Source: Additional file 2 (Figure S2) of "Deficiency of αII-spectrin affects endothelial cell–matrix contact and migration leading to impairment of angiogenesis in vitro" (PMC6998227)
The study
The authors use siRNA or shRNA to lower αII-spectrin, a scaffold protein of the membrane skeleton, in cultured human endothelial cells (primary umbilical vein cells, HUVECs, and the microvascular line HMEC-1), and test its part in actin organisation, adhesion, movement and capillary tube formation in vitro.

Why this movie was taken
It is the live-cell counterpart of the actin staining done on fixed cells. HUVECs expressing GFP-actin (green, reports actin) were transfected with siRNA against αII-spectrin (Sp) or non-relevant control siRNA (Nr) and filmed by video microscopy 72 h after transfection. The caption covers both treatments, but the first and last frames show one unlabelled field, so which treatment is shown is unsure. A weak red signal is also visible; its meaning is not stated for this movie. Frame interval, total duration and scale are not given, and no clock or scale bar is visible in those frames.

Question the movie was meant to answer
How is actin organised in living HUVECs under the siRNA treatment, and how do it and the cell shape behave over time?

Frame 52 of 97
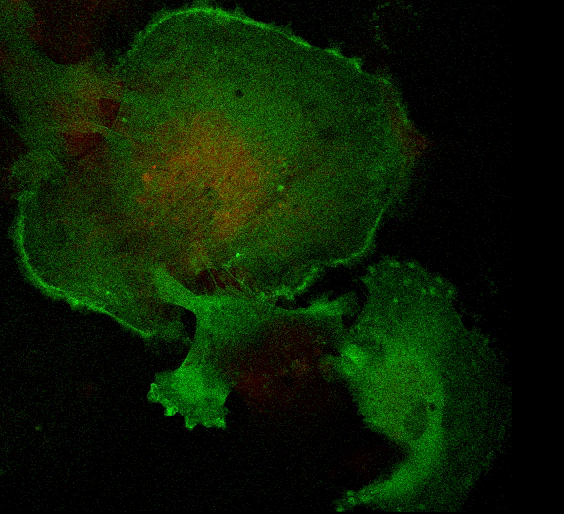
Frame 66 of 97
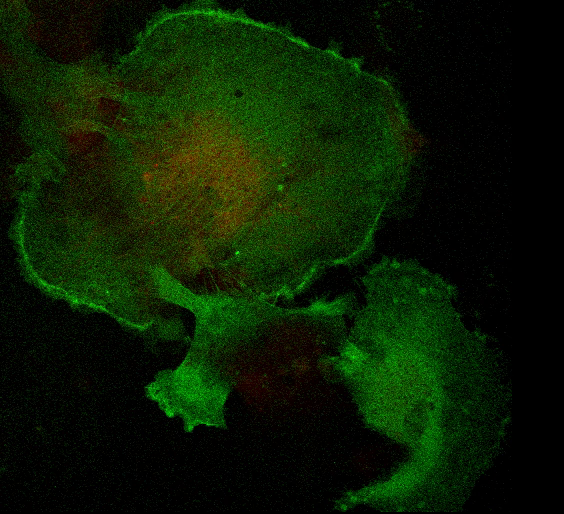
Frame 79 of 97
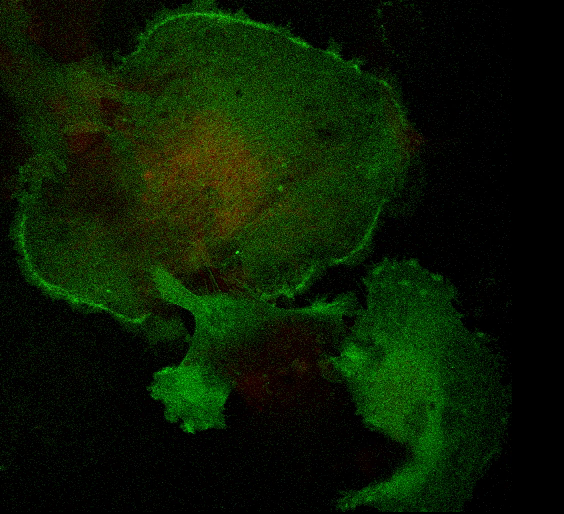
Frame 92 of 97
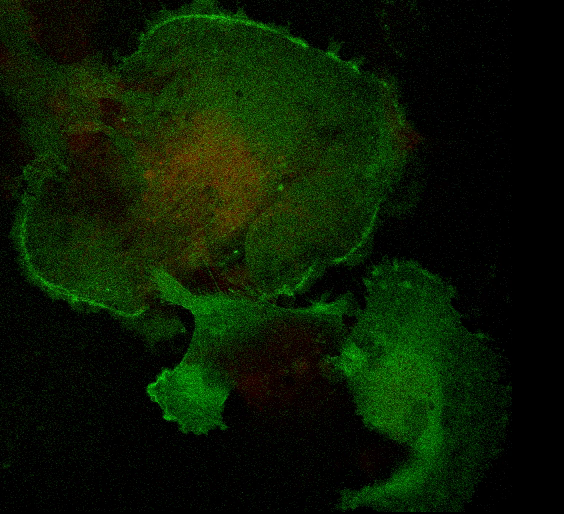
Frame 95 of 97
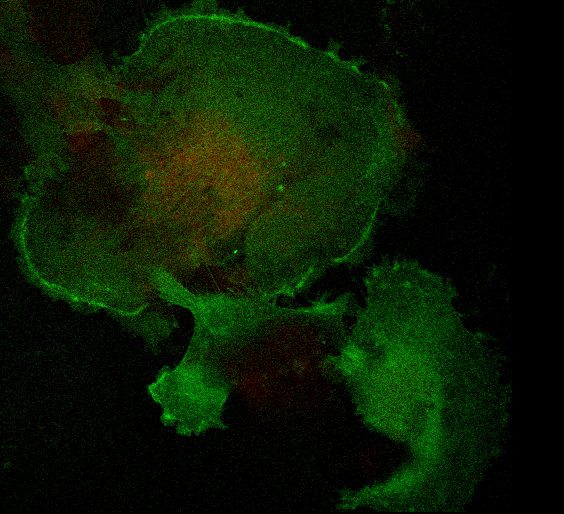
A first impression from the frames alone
A smooth curved boundary forms inside the cell and leaves a persistent actin spot in the depleted zone. Seen: a rounded edge appears in a region that was continuous earlier and shifts away from the contact. The bright GFP-actin spot near the roots of the strands shifts only slightly and ends up on the depleted side. Inference: an upper or thicker cytoplasmic layer may be withdrawing while a basal, attached structure stays. Other possibilities are a thinning zone that could precede an opening through the cell, or an overlapping cell moving. The different behaviour of spot and boundary is a useful clue that the notes do not use.

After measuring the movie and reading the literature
A cell edge retreats, leaving an actin dot
In one endothelial cell, an area beside a strand-bridged contact with its neighbour thins late in the movie, a smooth cell edge draws back on one side and an actin dot stays in the thinned area; ordinary retraction at the contact is the likeliest explanation, but the cause and the height structure are untested.

This is one event in one cell; the two other movies contain no comparable contact. No z-stack, adhesion marker, time scale or treatment label exists, so mechanism is inferred.

The large endothelial cell is joined to a branched neighbour by actin strands crossing a gap. Behind the strand roots, a darker pocket appears left of a bright actin spot around file frames 52-60 and extends past it until a smooth edge stands on its right at frames 79-95. The edge is well above noise: a step of 30 counts, against at most 7.6 at 200 control positions. The spot moves about 7 px up and left while the edge moves right, and their separation grows from 4 to 10 px; a reference spot stays within 1 px. The observation is real.

Two corrections: the file holds only 37 distinct images and its opening replays later ones, though the late event is unaffected; and the upper part of the edge follows a groove present from the start.

Red falls with green and focus is stable, so cell material has left the optical section. How much is left decides between explanations. Of five pocket patches, one is near-empty, while four keep 36-59% of lobe brightness. A thin remnant is thus likely across most of the pocket, which partly supports the first reader; whether it is a distinct basal layer is untested, and a second overlapping sheet would look similar. An opening through the cell is less likely: most patches are not empty and the edge has no actin rim (1.08-1.13 times interior, against 2.3 at the free margin), unlike toxin-induced tunnels. Against my reading, the pocket first appears separate from the gap, and its later joining depends on the threshold. The edge's convex shape is not secure for its newly formed part.

Retraction with thinning remains likeliest, at about 55%: the actin ridge moves inward by 4-13 px at 8 of 10 margin positions and 1-2 px at the other two. Threshold tracking of the outermost margin showed clear retreat only on the right. Retraction and gap formation at contacts are known in thrombin-treated GFP-actin HUVECs. What remains new is only the stranded spot beside a retreating edge, in one case.

None of the paper's figures, all opened, shows it. It bears on nothing about spectrin. A z-stack with a membrane dye would decide.

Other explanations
1. A second overlapping cell or flap slides away. For: 4 of 5 pocket patches keep 0.36-0.59 of lobe brightness, as one sheet of two would; an older groove bounds the lobe; GFP-poor neighbours exist. Against: 1 of 5 patches is near-empty beside the edge; no separate cell outline for the lobe was found. About 0.18. 
2. Opening through the cell body that later meets the gap. For: separate at first at strict thresholds, one strip near background. Against: 4 of 5 patches not empty; no actin rim (edge/interior 1.08-1.13 over t27-31, free leading edge 2.3), unlike the ringed tunnels in PMC5490010; edge shape leans against it but is decisive only if the upper groove-following part is included. About 0.12. 
3. True separation of an upper from a basal layer, as a distinct process rather than thinning. For: remnant in 4 of 5 patches, strands stay sharp. Against: near-empty strip directly at the edge; no z information. About 0.10. 
4. Artefact: local lifting out of the optical section, drift, focus, bleaching, replay. Replay is real but early; drift <1 px, focus stable, bleaching about 24%. Local lifting not excluded. About 0.05.

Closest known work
Nearest, PMC4320108 (opened): in GFP-actin HUVECs after thrombin, gaps form with centripetal retraction of the membrane and recoil of fibres apparently released from adhesions. Same: cell type, reporter, retraction at a contact. Differs: thrombin, confluent layer, gaps closed by lamellipodia. Left as new: only the arrangement of one edge drawing back while an actin spot stays, in one cell. 
PMC5490010 (opened): transcellular tunnels in toxin-treated HUVECs with actin cable; here no rim. 
PMC10959525 (opened): cell height and membrane mechanics in tunnel formation. 
PMC8185649 (opened): ROCK-inhibited HUVEC tunnels and closure. 
PMC12454053 (opened): TNF-alpha gap/lamellipodium cycles at junctions. 
PMC4382279 (abstract only): alpha-II-spectrin in invadosomes. 
A remembered study on endothelial micro-wounds was not found and is not used.

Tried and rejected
Large ROIs included spot and strands; replaced by local minima and then five small patches. The minima alone made the pocket look emptier than it is: 4 of 5 patches retain 0.36-0.59 of lobe, so my earlier dismissal of a remnant layer was too strong. The claim that the spot dims was dropped: 0.68 against bleaching 0.71-0.77. The convex-edge argument was weakened (88% over the new part of the edge). Row-by-row automatic edge finding failed near spot and strands; band step with lobe controls used instead. Edge positions before t26 are weak (<3.3 counts/px) and unused. Halo-based margin tracking was replaced by ridge tracking. Opening frames not treated as real time because of the replay.

